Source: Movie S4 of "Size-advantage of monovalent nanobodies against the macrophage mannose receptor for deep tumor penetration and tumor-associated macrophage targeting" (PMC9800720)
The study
The authors inject fluorescent nanobodies (small antibody fragments) that bind the macrophage mannose receptor (MMR, CD206) into mice, and compare single-unit (monovalent) and double-unit (bivalent) forms in liver, healthy muscle and tumour.

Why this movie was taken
It shows the monovalent nanobody, given alone, in healthy muscle. The exposed hind leg of a living, anaesthetised C57BL/6 mouse is filmed by two-photon microscopy. Green: FITC-dextran (2000 kDa) in the blood, marking vessels. Red: presumably the Cy5-labelled nanobody (the caption gives no colour key), injected intravenously about 20 s after filming starts. Single panel; each frame is probably a projection of a Z-stack. Stacks are about 17.8 s apart; the printed clock (min:s) runs from 00:00 to 11:34. Scale bar 100 µm. Identified from file order, the muscle-like vessel layout and the clock; the frames carry no nanobody label.

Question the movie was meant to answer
Where does the nanobody signal appear in healthy muscle after injection, and how does it change over time inside and outside the vessels?

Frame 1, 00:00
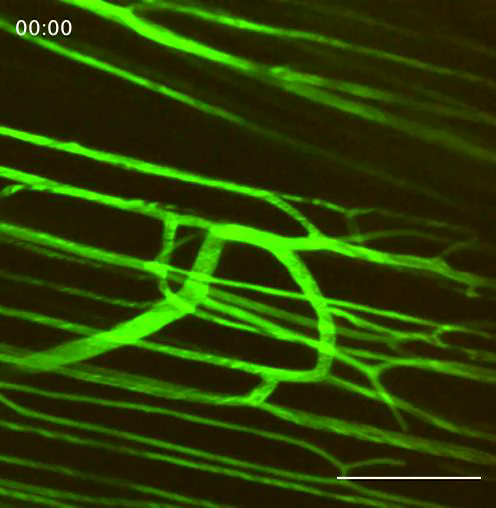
Skeletal muscle is fed by a microvascular bed shaped by its fibres: capillaries run lengthwise between the long, parallel muscle cells, short cross-links join them, and a wider branching vessel, probably a venule or terminal arteriole, connects with them. The fibres are unlabelled, so they and the thin connective tissue around them occupy the dark lanes between vessels. From other work, resident macrophages sit in that connective tissue, often beside vessels, and many carry MMR, a recycling endocytic receptor.

The experiment will ask how a small protein reaches those cells. Muscle capillaries have a continuous endothelium that should hold back 2000 kDa dextran, whereas a monovalent nanobody of roughly 15 kDa should pass between endothelial cells fairly easily, then either bind MMR or wash back out as the kidneys clear the blood.

At this moment, before injection, the bed appears intact and perfused. Dextran fills the vessels with sharp borders and no evident leakage, and fine mottling and oblique streaks inside several of them probably mark red cells, which exclude dextran, moving during the scan. No distinct nanobody signal appears in vessels or tissue, so this frame is the baseline; macrophages cannot yet be identified.

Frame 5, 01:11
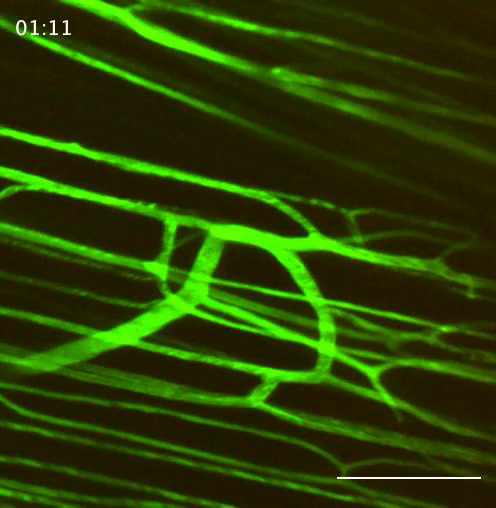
The muscle bed is still circulating blood normally, and the nanobody has not yet become detectable in it. The vessels keep their calibre and branching, and the dextran stays inside sharp borders, so neither the endothelial barrier nor vessel tone has visibly changed. The dark mottling in the wider vessels and the gaps in one thin capillary shift from stack to stack. This supports the earlier reading that red cells are passing through, although these frames are too far apart to give flow speed or direction.

If injection came at about 20 s, the lack of signal some 50 s later is unexpected, because blood circulates through a mouse within seconds. Possibly the dose was given slowly or late, or the diluted nanobody is still below the display threshold or hidden by the very strong dextran signal. The lanes between vessels also remain dark, so there is no evidence yet of nanobody leaving the capillaries or binding MMR on macrophages.

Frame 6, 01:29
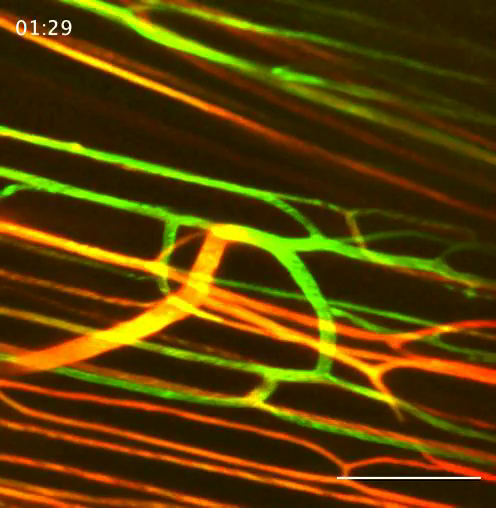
The injected nanobody has now reached the muscle in the bloodstream, as its presumed Cy5 signal rises sharply within one stack interval and takes the exact shape of the vessels. That abrupt arrival suggests late delivery, not a signal hidden by dextran as I proposed earlier.

Filling is uneven. The wide oblique vessel, its side limb and many lengthwise capillaries carry strong signal, while the curved vessel and its connected branches still show mostly dextran. The bolus may have been caught mid-passage, with arterial-side vessels filled before draining ones. However, each stack is built plane by plane over many seconds, so vessels in later-scanned planes could look filled simply because the nanobody arrived during the scan. The change where the labelled limb joins the unlabelled vessel fits either reading, so arteriole and venule remain unassigned.

The lanes between vessels stay largely dark and dextran remains confined, so neither extravasation nor macrophage binding is evident yet.

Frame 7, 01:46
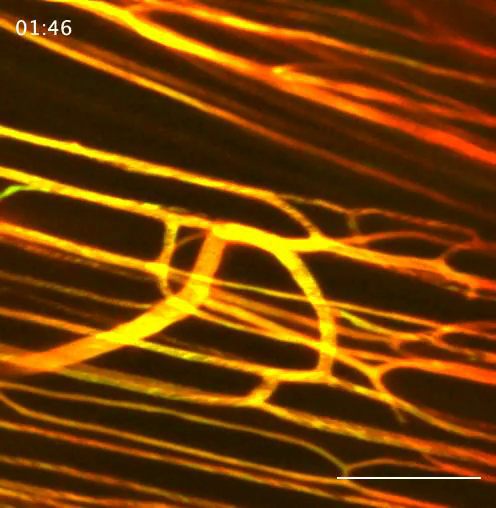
The nanobody has now spread through almost the whole microvascular bed, as expected when a bolus completes its first pass and mixes into the circulating plasma. The curved vessel, its branches and the wide upper vessel, which still showed mostly dextran one stack ago, now carry both tracers. Meanwhile, several of the lengthwise capillaries that filled first have lost some nanobody signal relative to dextran, probably because the concentrated front has passed and more dilute plasma follows.

A short side branch and a thin segment beside the curved vessel remain dextran-rich, perhaps because plasma exchanges slowly there. The later filling fits a draining role for the curved vessel, but scan timing could still explain it, so arteriole and venule stay unassigned.

The nanobody still follows the vessel lumens and the lanes between them stay largely dark. At this stage its distribution reflects blood delivery; neither appreciable extravasation nor binding to MMR-bearing macrophages can be seen.

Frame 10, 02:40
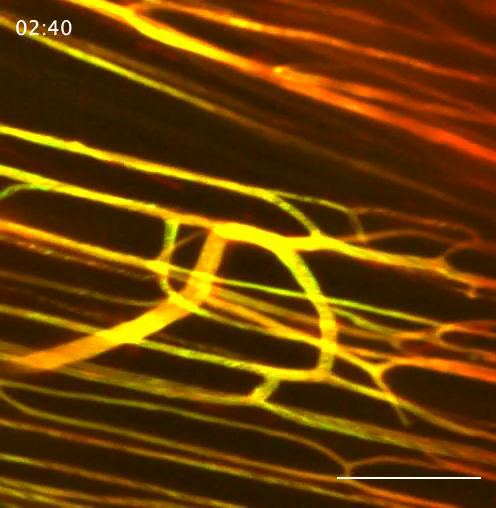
The circulating nanobody is now leaving the muscle's plasma pool: over about 54 s its signal falls in many capillaries, the curved vessel and its downstream cross-link, by roughly a third at the lower end of the curved vessel. The decline is gradual and includes vessels that filled late, so it probably reflects more than the passing bolus front I described earlier. Mixing through the blood, escape into tissues throughout the body and kidney filtration would all lower plasma nanobody, while 2000 kDa dextran is too large to follow.

The wide oblique vessel seems unchanged, but its nanobody signal sits at the display maximum, so a fall there would not show.

The first nanobody is also appearing outside the vessels. In the lanes around the dimmer branches of the upper vessel a diffuse signal rises while plasma falls, as expected if nanobody is entering the interstitium and dextran is not. By 02:40 a few faint, discrete patches can also be made out, below the upper lengthwise capillary and beside the upper vessel, possibly the start of binding by macrophages. Dextran keeps sharp borders, and shifting streaks indicate continued red-cell flow.

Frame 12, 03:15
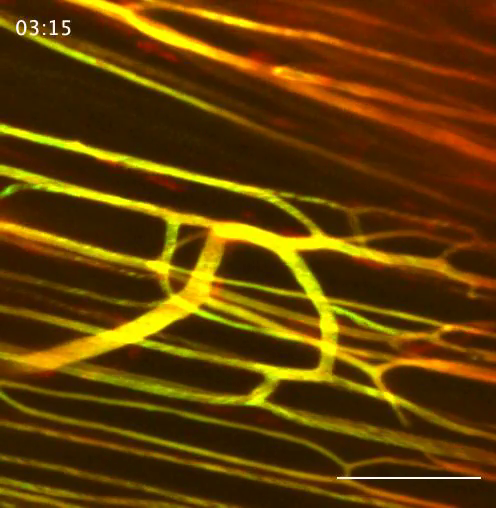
Nanobody is now collecting outside the vessels at discrete sites, probably macrophages in the connective tissue between muscle fibres. The few faint sites of 02:40 brighten in place and more appear beside capillaries and in the lanes between fibres, several elongated along the fibre axis, about 15–25 µm long, with little evident dextran.

Meanwhile, nanobody keeps falling in the curved vessel and many capillaries. Patches that gain signal while plasma loses it suggest capture by MMR, since freely diffusing nanobody should spread more evenly and follow plasma down. A fainter, diffuse signal also lies in the lanes, strongest around the dimmer branches of the upper vessel; there it reaches its highest level around 02:58 to 03:15, over a minute after the plasma peak. That lag fits unbound nanobody in the interstitium, although out-of-focus light could contribute. Pooling in tissue pockets or nonspecific uptake at the patches is still possible, and surface binding cannot be told from internalisation. Dextran's sharp borders argue against a general vessel leak.

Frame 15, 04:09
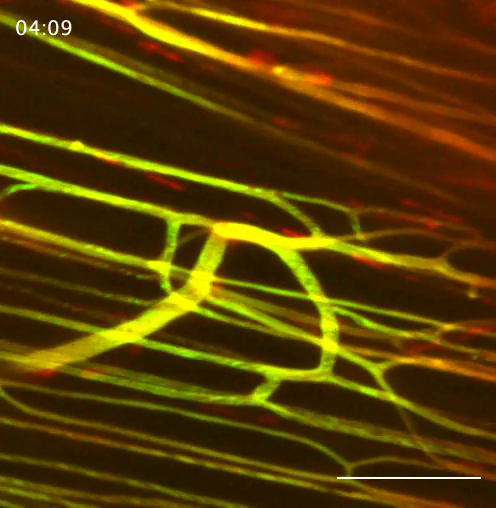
The perivascular cells, probably MMR-bearing macrophages, keep accumulating nanobody while the blood loses it. Patches along the upper lengthwise capillary, at the bend of the curved vessel, at the far end of the oblique vessel and in the lanes brighten without moving, and more become distinct among the capillaries toward the right. Fading vessel signal improves their contrast, but patches in dark lanes also brighten, so the gain is probably real.

Plasma nanobody falls by about a further fifth across the vessels. The wide oblique vessel visibly dims too, now that its signal has come down from the display maximum, so nothing suggests lasting retention there. The diffuse lane signal has stopped rising.

These opposite trends strengthen the case for capture: nanobody crossing the endothelium probably binds MMR faster than it detaches, and receptor recycling could add to uptake. Sites beside vessels may fill readily because diffusion distances are short. Fixed positions fit resident cells, but nonspecific trapping remains possible. Dextran remains confined, so the endothelium still appears selective by size.

A thin capillary past the fork beyond the curved vessel, blunt-ended until now, shows a faint onward stretch at 04:09, from plasma entering it or a small depth shift in the same stack.

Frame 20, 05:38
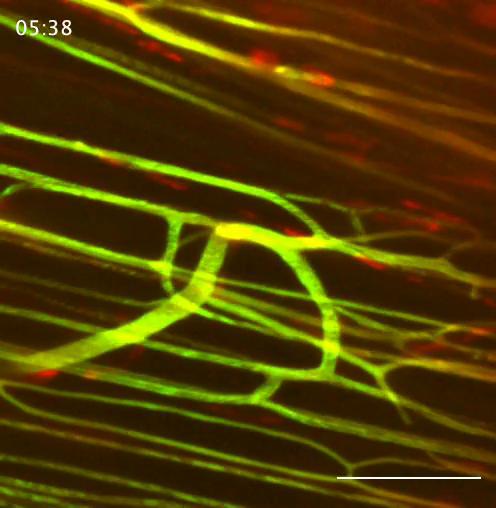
The muscle's plasma continues to lose nanobody, by about a quarter over these 89 s, while the probable macrophages diverge. The cluster toward the right and the patch at the far end of the oblique vessel still gain signal clearly. The two rounded patches against the upper vessel and the pair flanking the vessel past the curved vessel's bend have levelled off, and the patch below the upper lengthwise capillary is weaker at 05:38 than at 04:44. Uptake is therefore uneven from site to site, perhaps because cells differ in MMR, access or supply. Gain or retention against falling plasma favours binding over free interstitial tracer, though it cannot exclude nonspecific uptake. The slow vascular decline fits continuing kidney clearance and escape into tissues throughout the body.

The onward stretch of the thin capillary past the fork lasts only from 04:09 to 04:44; from 05:02 it ends bluntly again, as it did at the start. This was a brief excursion, either a pulse of plasma or a shift in imaged depth, and it gives no evidence of a blockage. Neighbouring vessels still show shifting red-cell streaks, and no dextran leak appears.

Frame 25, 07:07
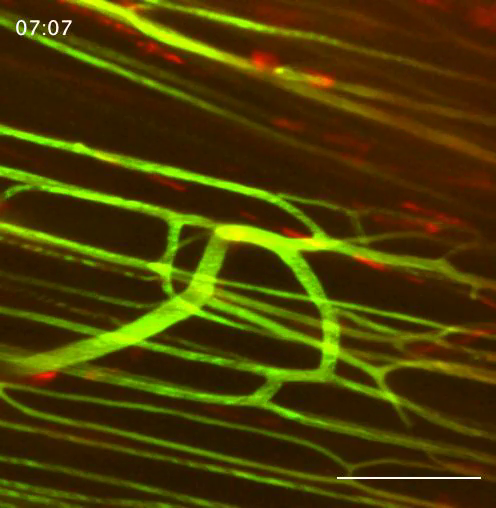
The system continues washout from blood and retention in tissue. Plasma nanobody falls by about another quarter over these 89 s, most clearly in the wide oblique vessel, the curved vessel and the upper vessels, which now look closer to dextran alone. The diffuse signal in the lanes around the upper vessel's dimmer branches declines too, as unbound interstitial nanobody would when the plasma level drops.

Most probable macrophages, beside the upper vessel, at the far end of the oblique vessel and in the cluster toward the right, stay in place with little clear gain or loss; the patch below the upper lengthwise capillary keeps fading. Uptake may now roughly balance release as supply falls, or captured nanobody may simply be held by MMR or inside cells; the movie cannot separate these.

The thin capillary past the fork stays blunt, its usual appearance, so it probably just leaves the imaged depth there. Nearby, one thin capillary shows dextran broken into beads, probably plasma gaps between red cells in single file. Streaks still shift in wider vessels and dextran stays confined, so perfusion and the barrier hold.

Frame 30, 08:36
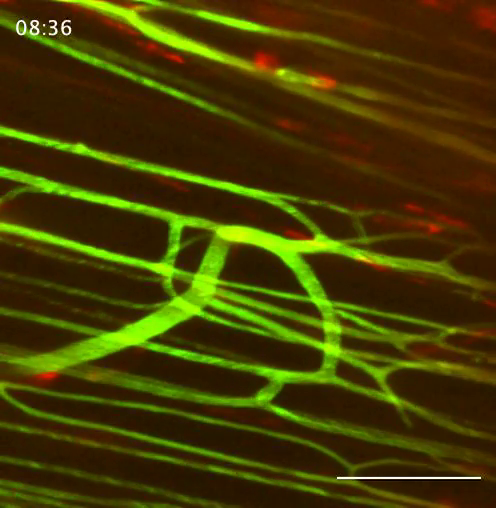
The muscle stays in the slow phase of washout and retention. Plasma nanobody loses roughly a fifth of what remained, a much smaller absolute drop than in the first minutes, as expected once fast mixing and escape into tissues give way to slower clearance, partly offset by unbound nanobody returning from tissue.

The probable macrophages in the cluster toward the right and at the far end of the oblique vessel keep their signal and position. Those against the upper vessel dim slightly, and the pair flanking the vessel past the curved vessel's bend and the weak patch below the upper lengthwise capillary look fainter at 08:36. Some thin capillaries change in the same stack, so a small depth shift may contribute, but release of nanobody or bleaching could too. With plasma supply low, little new nanobody seems to be captured at most sites; MMR saturation need not be involved.

Dextran gaps in the thin capillaries keep changing as red cells pass, and the capillary past the fork remains blunt. No dextran leak appears, so perfusion and the barrier remain intact.

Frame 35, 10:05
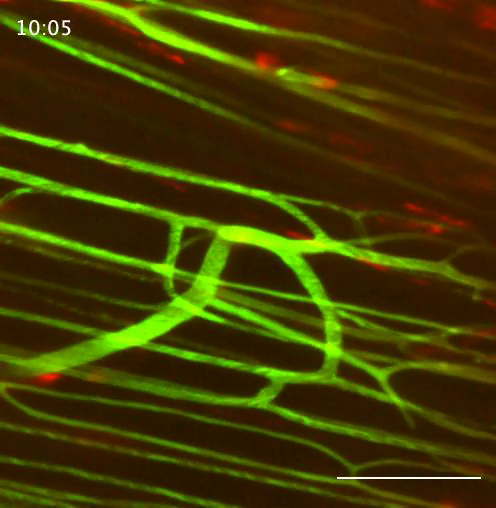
The muscle is in a late, slow phase: plasma nanobody still declines, by roughly a seventh over these 89 s, and the probable macrophages now separate into two groups. The cluster toward the right and the patch at the far end of the oblique vessel hold position and brightness. The patches against the upper vessel, the pair flanking the vessel past the curved vessel's bend and the weak patch below the upper lengthwise capillary each lose about a tenth or more, while dextran beside them is nearly steady. Holding signal this long after the plasma peak fits binding or internalisation through MMR, although trapping would look similar. The losses could be detachment as plasma empties, fading plasma light overlapping those vessel-side sites, or bleaching, though bleaching alone should not spare the other group.

Flow in single capillaries fluctuates. In the fan between the wide oblique vessel and the curved vessel, one pale capillary that looked unusually dextran-rich at 08:36 is back near its usual level by about 09:47, so its dimming is the end of a brief rise, not a lasting loss of flow. Red-cell content or a small depth shift could explain it.

The blunt capillary is unchanged, streaks still shift in larger vessels, and no dextran leak appears.

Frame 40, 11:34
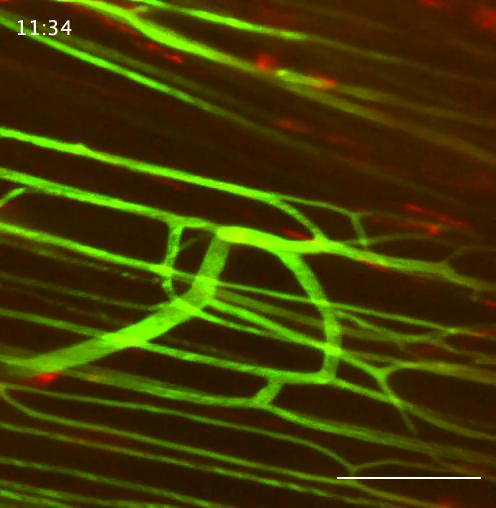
The muscle ends the recording in slow washout with uneven retention. About ten minutes after the nanobody arrived, vessels are dominated by dextran, while the probable macrophages in the cluster toward the right and at the far end of the oblique vessel keep most of their signal. The patches against the upper vessel and the pair flanking the vessel past the curved vessel's bend remain visible but keep dimming, and the patch below the upper lengthwise capillary is now weak. Nanobody was thus first a blood tracer, then a marker of discrete perivascular and interstitial sites. Sites that keep signal as plasma empties fit MMR capture best; weaker sites may release nanobody, bleach or hold it more loosely.

Capillary flow still fluctuates. The thin branch leading from the upper lengthwise capillary to its short cross-link, already gapped in earlier stacks, shows clear dextran beads at 10:58, then fills continuously at 11:16 and 11:34, and the cross-link brightens. A train of red cells probably gave way to plasma-rich flow. The blunt capillary reaches slightly farther, too little to distinguish filling from a depth shift. Dextran stays confined, so no gross barrier failure accompanied nanobody entry into tissue.

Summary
Muscle capillaries deliver a small tracer to resident cells while holding large dextran in the blood. Before arrival (00:00 to 01:11) the bed was perfused and no nanobody was evident. The presumed nanobody signal appeared in vessels by 01:29 and filled nearly the whole bed by 01:46. It then fell, quickly at first and ever more slowly after about 05:38, to roughly a fifth of its peak or less by 11:34, probably through mixing, escape into tissues and kidney clearance. Early values in wide vessels are at the display maximum.

Meanwhile, nanobody left the vessels. A diffuse signal around the upper vessel's dimmer branches peaked near 03:00, later than plasma, then declined. Discrete sites beside vessels and between fibres were faint at 02:40, distinct at 03:15 and brighter at 04:09. They are probably macrophages whose MMR binds, and may internalise, the nanobody; most macrophages of uninjured muscle carry MMR (PMC9629833). Some sites levelled off by 05:38, while others gained until about 07:07. Retention was uneven: the cluster toward the right and the far end of the oblique vessel kept most of their signal to 11:34, patches against the upper vessel lost about a fifth to a third after 05:38, and one below the upper lengthwise capillary lost over half. Dextran showed no evident leak, so passage appeared size-selective.

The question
The movie answers most of it. The signal goes first to vessels (01:46), then to vessels plus discrete extravascular patches (04:09), then mainly to patches against dextran-dominated vessels (07:07 and 11:34). The patches were absent at 00:00. Vessel signal falls while patches rise, so the two compartments follow different courses.

Alone it does not prove that the patches are macrophages or that MMR holds the nanobody. The study's blocking movie in muscle, with excess unlabelled nanobody, helps: nanobody fills vessels and hazes the lanes, but far fewer compact sites gain signal, which supports MMR binding. It is one field, and many of its vessels slow or stall, so delivery differs. In other work blocking cut anti-MMR nanobody uptake in heart, liver and spleen at one hour, but whole-muscle uptake hardly changed (PMC6340911), so MMR-bound tracer may be a small share of the muscle total. Interstitial nanobody is not cleanly separated from out-of-focus light, and the nanobody channel is inferred. Arrival was later than the stated injection time suggests, but all three muscle movies first show it at 01:29, so delivery timing is the likely reason.

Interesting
1. Patches cluster beside the upper vessel and among capillaries toward the right, with few among the lower capillaries. Macrophages may occupy particular connective-tissue niches, or depth may differ. Confidence in the pattern is moderate, in the cause low. Test: stain the same region for CD206, macrophage markers and collagen, in 3D.

2. Some patches keep their signal while others lose a third to more than half after 05:38, although dextran beside them changes little. Cells may differ in MMR level or internalisation, a monovalent binder may detach as plasma empties, or overlapping plasma light may fade at vessel-side sites. Confidence in the difference is moderate, in the cause low, because depth drift and bleaching could contribute. Test: follow the same cells in 3D with monovalent and bivalent nanobody, a non-binding nanobody and an endocytic marker.

3. The thin capillary past the fork is blunt in most stacks and shows a longer course only from 04:09 to 04:44. It may fill intermittently, but a small tissue shift in the same stack makes a change of depth at least as likely. Confidence is low. Test: fast line scans with labelled red cells through the full depth.

